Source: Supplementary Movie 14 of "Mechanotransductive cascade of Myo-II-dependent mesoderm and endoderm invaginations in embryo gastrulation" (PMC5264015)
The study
The authors apply controlled forces to living Drosophila embryos, using injected magnetic liposomes and micro-magnets or a needle, and test how tissue deformation and the genes snail, twist and fog affect myosin II, its activating kinase Rok, and cell and tissue shape at gastrulation.

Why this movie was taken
It is the wild-type reference in a Rok series; the companion movies show Rok-GFP embryos with snail RNAi, alone or with stimulation, and with snail plus fog RNAi and stimulation. The caption lists no RNAi or stimulation here. Green is Rok-GFP (Rho-associated kinase fused to GFP, expressed from a ubiquitin promoter). Single panel, live spinning-disc imaging; the series concerns the ventral mesoderm, but the caption does not state the view or orientation. Duration 1400 s over 100 frames, so about 14 s per frame if evenly spaced. No clock or scale bar is visible in the two frames checked.

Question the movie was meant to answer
Where is Rok in the cells of an unperturbed embryo, and do its distribution and the tissue change over time?

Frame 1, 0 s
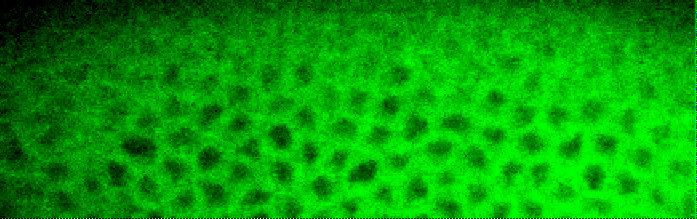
This is the surface epithelium of a Drosophila embryo around gastrulation, a sheet formed when membranes enclose the cortical nuclei of the syncytial blastoderm. In the ventral mesoderm, Twist and Snail are known to switch on apical signalling, including secreted Fog, which acts through G proteins and RhoGEF2 to activate Rho1. Rho1-GTP recruits and activates Rok at the medial apical cortex. Rok then phosphorylates the myosin II regulatory light chain, and pulsed actomyosin contraction shrinks the cell apices and folds the tissue inward. The study asks whether mechanical strain can also feed this pathway. This unperturbed embryo shows the normal course of Rok, against which the snail and fog knockdowns can be read.

At this moment Rok is mostly cytoplasmic. Rok-GFP fills a continuous haze around regularly spaced, rounded dark areas, most likely nuclei that exclude the fusion protein, cut at different heights by the optical section. Neither medial apical spots nor a clear junctional mesh stands out, and no furrow is visible, so the sheet is probably at late cellularization or just before constriction. A focal plane below the apical cortex could also hide a cortical pool. The brightness gradient probably reflects embryo curvature or illumination rather than patterned Rok.

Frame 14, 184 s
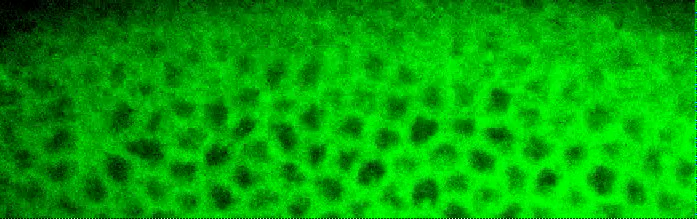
The epithelium has not begun to constrict: Rok is still mainly a cytoplasmic pool, and the cells largely keep their neighbours, with only slight drift of the whole sheet. Rok-GFP continues to surround the nuclei without gathering into medial spots or a junctional mesh, so this optical section gives no sign of the Rho1-driven recruitment expected before contraction.

What does change is the level of individual nuclei. Some Rok-poor profiles broaden and darken over about two minutes and stay larger, while a close neighbour shrinks and nearly fades into the cytoplasm; more profiles also become distinct toward the dimmer margin of the sheet. A uniform focal shift would not easily produce such opposite changes side by side, so nuclei are probably moving along the apicobasal axis, or changing shape, independently within their columnar cells, perhaps with some overall focal drift added. These profiles report nuclei, not cell apices, so their widening is not evidence of apical expansion.

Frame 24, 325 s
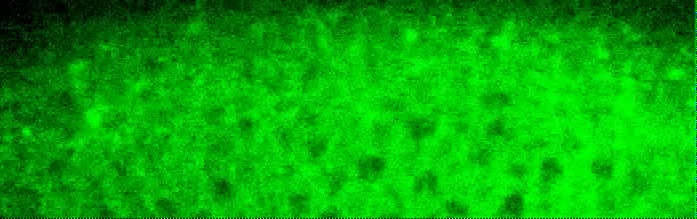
The sheet starts to converge and the first local concentrations of Rok appear, in a section that now lies mostly above the nuclei, in apical cytoplasm. Nuclei across the sheet lose about a third of their contrast together within a single frame, between 226 and 240 s, while a few persist in the same cells. Such a sudden, shared change is better explained by a shift of focus or of the whole embryo than by each nucleus migrating. The patchy fading that follows could include real basal movement of nuclei, which in other work accompanies mesodermal constriction, but this view cannot separate the two.

From about 240 s, nuclei nearest the edge opposite the dim margin and texture near that margin both move inward, each by roughly a fifth of a nuclear spacing by 325 s. Whole-sheet drift cannot move the two flanks in opposite directions, so apical tension has probably begun to pull, although a changing section through a curved surface could contribute.

Small Rok-GFP foci become visible mainly toward the curved margins, where the section probably grazes the apical surface, and at least one persists for about 40 s. They may be early Rho1-dependent apical clusters, or a cortical pool only now in focus. They are too sparse to assign one to each cell; most Rok remains diffuse, and no furrow is visible.

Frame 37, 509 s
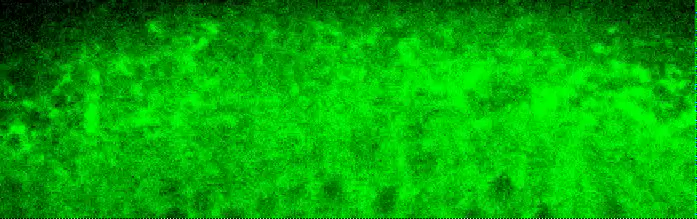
Rok is shifting from a uniform cytoplasmic pool towards local cortical accumulations while the tissue converges from both sides, as expected if Rho1 is becoming active at the apical surface and myosin is starting to pull linked apices together. Between 325 and 509 s, features near the dim margin, including Rok foci, move inward by about two-thirds of a nuclear spacing, and nuclei along the opposite edge move to meet them by a little under half a spacing. Whole-sheet drift cannot explain these opposing movements, although curvature and a changing section could contribute.

The isolated foci near the curved margins multiply and join into short streaks, and at one end of the field Rok-GFP partly outlines small Rok-poor compartments. One focus seen at 325 s lengthens from about 380 s into a bar roughly one nuclear spacing long and is still there at 509 s. That persistence suggests a stable cortical or cell-contact assembly rather than a single Rho1 pulse. Without a membrane marker, medial clusters cannot be told from junctional Rok.

Nuclei keep fading, now gradually, until by 509 s they remain clear mainly along the edge opposite the dim margin. Basal nuclear descent or a section moving apically would both explain this, and the latter could also expose existing cortical Rok. Much Rok is still diffuse, and no furrow is visible.

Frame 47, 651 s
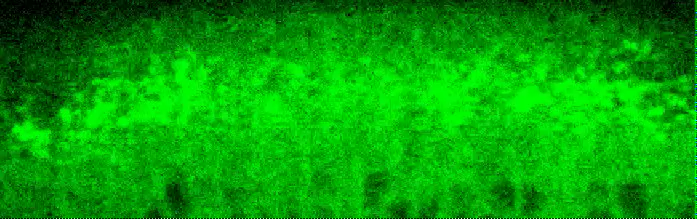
Rok is now concentrating into a band as the tissue keeps converging on it from both sides, consistent with mesoderm contraction. Foci lying near the dim margin at 509 s shift inward, by about two-thirds of a nuclear spacing, or disappear as neighbouring patches merge, most clearly at both ends of the field. Nuclei along the opposite edge advance towards the band by up to about half a spacing. These opposing movements are hard to explain by drift of the whole sheet, although embryo curvature and a changing focal plane could contribute.

At one end, Rok around a small Rok-poor compartment closes into a compact patch between about 537 and 580 s, probably a shrinking apex or one filling with medial Rok. The neighbouring bar tilts and merges into a broader patch, so it was less stable than I suggested earlier. Rho1-driven recruitment, with myosin pulling apices together, probably underlies both changes; crowding would also brighten existing Rok. Diffuse Rok remains, and no furrow is clear.

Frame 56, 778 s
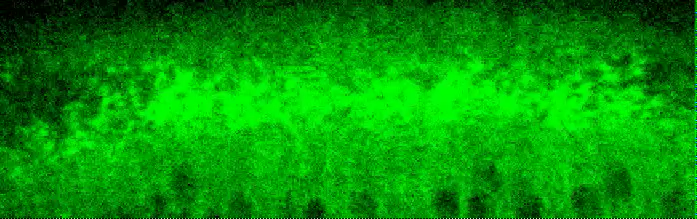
The mesoderm's Rok is consolidating into one continuous band along the midline of the signal, with tissue still being drawn in from both sides. Separate patches at 651 s have largely joined across the middle by 764 s. Nuclei along the near edge shift gradually towards the band and new ones enter behind them, while foci near the dim margin at one end move the opposite way. Focus alone would not readily bring flanking cells together, so Rho1-driven recruitment and myosin contraction pulling across linked apices probably explain this.

The outer end behaves differently. Its compact patch holds until about 693 s, then breaks up and fades, and the adjacent broad patch thins into a bar bordering a Rok-poor space. So the closure I read as a shrinking apex was not lasting. Rok may be dissociating after a pulse, neighbours may be stretching these cells, or they may be leaving the focal plane on the curved surface. No furrow is clear yet.

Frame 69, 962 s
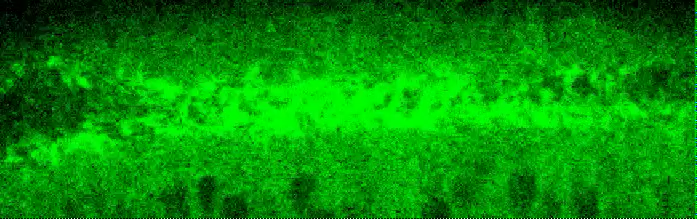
The mesoderm is probably starting to sink as well as converge. At one end, Rok-GFP resolves into two borders around a widening Rok-poor space: foci along the near border merge into a continuous bar by about 933 s, while new foci collect along the far border. If the surface there has dropped through this fixed optical section, the space is outside the cells and the borders are the furrow's Rok-rich apical walls. A smaller Rok-poor pocket opens at the opposite end from about 877 s, and by 962 s gaps also interrupt the central band. Embryo curvature would place the ends closest to leaving focus, so this order need not mean that they fold first.

Flanking nuclei keep moving gradually towards the band, and some fade, so apical contraction is probably still pulling tissue inward. Surface sinking may therefore explain the earlier patch breakup better than Rok dissociation, although cell stretching or focal drift remains possible. Rok stays concentrated along the band throughout.

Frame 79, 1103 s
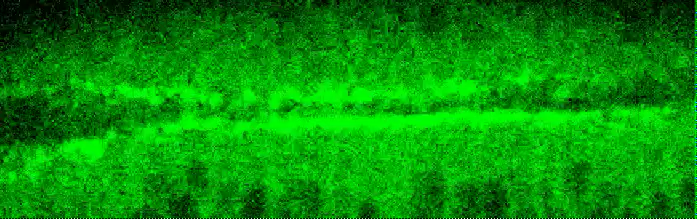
The mesoderm is now visibly invaginating: its central, Rok-rich apical surface has sunk out of the optical section, leaving a groove between two Rok-rich walls. The gaps at both ends extend inward, and between about 1032 and 1061 s the central band splits. By 1103 s a narrow Rok-poor slit runs along most of its length. The bordering Rok persists, so sinking explains the slit better than a general loss of Rok from the cortex. This strengthens the furrow reading at 962 s.

The far wall moves inward while the near wall stays roughly in place, and flanking nuclei advance towards it. Surrounding tissue is therefore still converging, probably pulled by myosin activated by this Rok and transmitted through linked apices. The near wall sharpens into a nearly continuous line while the far wall stays punctate. That could reflect aligned apical cortices cut edge-on on one side and obliquely on the other, rather than different Rok activity. The wider outer end has not closed.

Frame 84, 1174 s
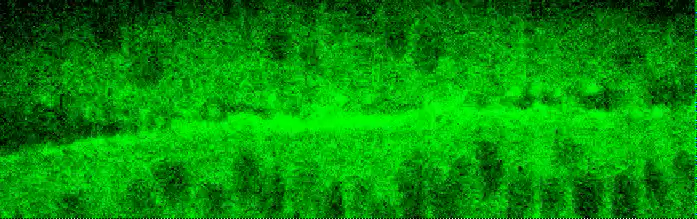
The furrow is closing at this depth, and the tissue flow abruptly speeds up. The flanks approach each other about three times faster than between 962 and 1103 s, each moving roughly one nuclear width in about 70 s. In other embryos, rapid internalisation begins together with ventral movement of the lateral cells (PMC4846315), and this acceleration has been read as buckling of the mesoderm aided by compression from the ectoderm (PMC9081377). This embryo has therefore probably passed from slow apical constriction into fast invagination, though one section reports neither depth nor force.

The far wall keeps moving toward the nearly stationary near wall. The central slit narrows most clearly between about 1131 and 1160 s, leaving one Rok-rich seam by 1174 s. Small Rok-poor pockets persist at one end and a narrowing wedge at the other, so closure is incomplete. Nuclei reappear on the far side from about 1117 to 1145 s, as incoming cells or a deeper section would both predict. Some near-side profiles lengthen toward the furrow, perhaps because their cells are tilting or stretching.

Far-wall foci fade or merge, while the near wall at the open end loses its patches and becomes a thin, smooth line. The most Rok-rich apices have probably sunk below view, leaving less enriched neighbours at the lips, but Rok dissociation could contribute.

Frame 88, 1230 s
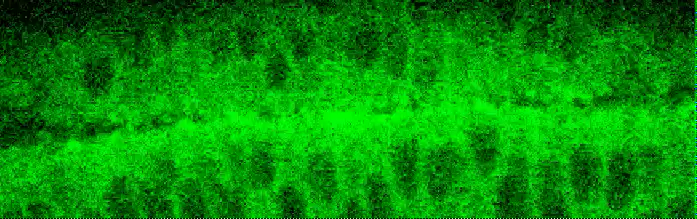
The fast closure continues: both flanks converge on the furrow at the highest speed so far, roughly two nuclear widths per minute between them, and the lips are pressing together over the invaginating mesoderm. One far-side nucleus near the open end moves steadily toward the seam by most of its own diameter, while near-side nuclei approach from the opposite direction by up to about one nuclear width. The seam itself barely shifts, so whole-sheet drift cannot explain this. The wedge at the open end narrows, and the pockets at the other end flatten into a thin slit that mostly closes but remains traceable.

Rok is meanwhile less sharply concentrated: the compact seam becomes a broader, patchier band, and the smooth near-wall line breaks up. The tissue thus moves fastest while visible Rok concentration falls. The most Rok-rich mesodermal apices have probably sunk further below view, leaving neighbours with less apical Rok at the lips, so this is not evidence that contraction has stopped. Rok dissociation or obliquely cut walls could contribute. More nuclei are distinct on both flanks, consistent with lateral cells arriving, although a deeper section would also reveal them.

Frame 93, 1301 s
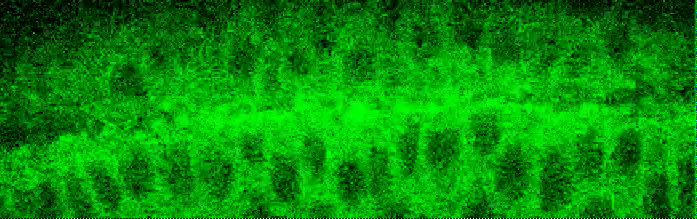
The flanks keep closing fast over the internalised mesoderm, though the flow begins to slow, so convergence outlasts closure of most of the groove at this depth. Over these 70 s near-side nuclei advance towards the seam by roughly one nuclear width, and far-side nuclei move inward by a similar distance, while the seam itself shifts by less than half a width towards the far side. The far-side nucleus followed earlier near the open end keeps advancing but fades by about 1273 s, as a more lateral neighbour becomes distinct and moves in behind it. Cells nearest the lips may be tilting or sinking out of the section as lateral cells replace them.

The remaining wedge at the open end fills progressively and loses its sharp border, while near-side nuclei there resolve into an orderly row. Some of this could be a deeper section. Rok persists in a patchy central band, with no clear further loss, so the lips probably retain some cortical Rok, although crowded apical cytoplasm could contribute. A trace of the slit remains at the opposite end.

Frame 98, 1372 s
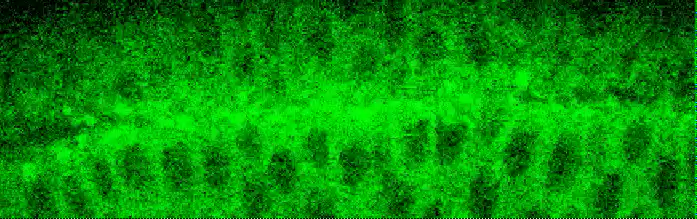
The flanking epithelium still feeds towards the furrow, but at less than half the speed of the previous 70 s, so the fast phase of convergence is ending while individual cells turn over at the furrow's edge. Several near-side nuclei advance towards the nearly stationary seam by up to about half a nuclear length. Two near-side nuclei close to the lip fade while others become distinct further back. The lateral far-side nucleus that came into view near the open end also edges inward and fades. This repeats the earlier sequence: lip cells probably tilt or sink as more lateral cells move up, although nuclei shifting along the apicobasal axis could contribute.

The furrow is not fully sealed. The wedge I described as filling is again traceable as a narrow gap with small Rok foci along it, and the slit at the opposite end persists. Beside that slit, a compact Rok focus on the far side lasts from about 1329 s to 1372 s, probably a retained apical or junctional pool. Rok otherwise stays in a broad, patchy band with no clear net loss, so convergence continues without a renewed sharp Rok line at this depth.

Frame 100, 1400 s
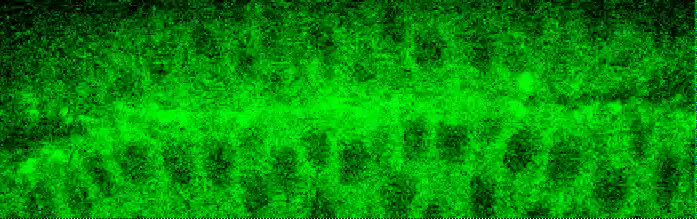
The furrow is still held between its two flanks, and convergence is now slow but not clearly over. Near-side nuclei edge towards the seam by about a tenth of a nuclear width in these last 28 s, a small but consistent movement; the far side shows a similar tendency that is within its scatter. Two profiles beside the lip, one near the middle and one near the slit, lose contrast, perhaps because those cells are tilting or sinking. The wedge and the slit both remain open.

The far-side Rok focus beside the slit becomes rounder and more distinct, and has now lasted about 70 s in nearly the same place. A stable apical or junctional assembly fits, but one Rho1 pulse could last about as long.

Over the movie, this unperturbed embryo's Rok goes from mainly diffuse to a concentrated band, which then splits and sinks as the tissue folds, while convergence begins slowly, accelerates once the groove has formed and slows again. The broad band left at the lips is probably residual cortical Rok mixed with crowded apical cytoplasm. That order fits Rok driving contraction, but one fixed section cannot prove it.

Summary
In the ventral mesoderm, Twist and Snail are known to promote apical Rho1 signalling. Rho1 recruits Rok, Rok activates myosin II, and linked apices contract and fold the sheet inward. This embryo follows a course that fits that pathway. From 0 to 184 s, Rok-GFP is mainly cytoplasmic around Rok-poor nuclei and the flanks do not converge. From about 240 s both flanks begin to move slowly inward. Sparse foci appear by 325 s and become patches and streaks by 509 s, although a sudden shift of the section towards the apices, between 226 and 240 s, may have exposed some of them. From 651 to 778 s the patches join into a band. Rok-poor spaces open at the ends by 962 s, and the band splits into two walls by 1103 s, probably because the mesodermal apices sink below the section. Convergence then accelerates three- to fourfold, is fastest around 1160–1230 s as the walls meet, and falls to a slow rate by 1372–1400 s. Rok remains in a broader, patchier band, and the furrow is not fully sealed at either end.

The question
Partly answered. Rok's distribution and the tissue both clearly change: Rok is diffuse at 0 s, patchy at 509 s, banded along the converging midline at 962 s, and broadly concentrated at a seam between advancing flanks at 1230 and 1400 s. The split at 1103 s and the acceleration that follows are the best evidence for invagination. Rok's position within each cell is not resolved. Without a membrane marker or depth series, medial apical Rok cannot be told from junctional Rok, nor recruitment from crowding or a changing section. The unstimulated snail RNAi companion shows neither a Rok band nor convergence over the same duration, but its section stays mostly among the nuclei. The order is compatible with Rok driving contraction but does not test it, and this reference alone cannot show what snail, fog or mechanical strain contribute.

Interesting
First, neighbouring nuclei change profile in opposite directions between 0 and 184 s, before visible Rok accumulation. They may move independently along the apicobasal axis before contraction coordinates the tissue. Moderate confidence; image a nuclear marker in depth and track it, with and without microtubule disruption.

Second, convergence is fastest after the Rok band has split, while visible Rok concentration falls. Other work finds a similar acceleration and proposes mesoderm buckling under ectodermal compression (PMC9081377). High confidence in the acceleration, low in its cause; image Rok and membranes in depth, and block Rok acutely before or after the split.

Third, around 1103–1174 s one furrow wall is smooth and nearly stationary while the other is punctate and moves. The flanks may differ in tension, but the companion wild-type embryo with labelled membranes shows a similar smooth wall and a more irregular one beside the curved margin, which favours oblique sectioning. Low confidence; repeat with the ventral midline centred, and compare recoil after laser cuts on each side.

Fourth, a compact Rok focus beside the remaining slit lasts from about 1329 to 1400 s. It could be a stable apical or junctional assembly, a long Rho1 pulse, or an aggregate. Low confidence; image Rok-GFP with a Rho1-GTP sensor, myosin and E-cadherin, and measure Rok turnover by photobleaching.

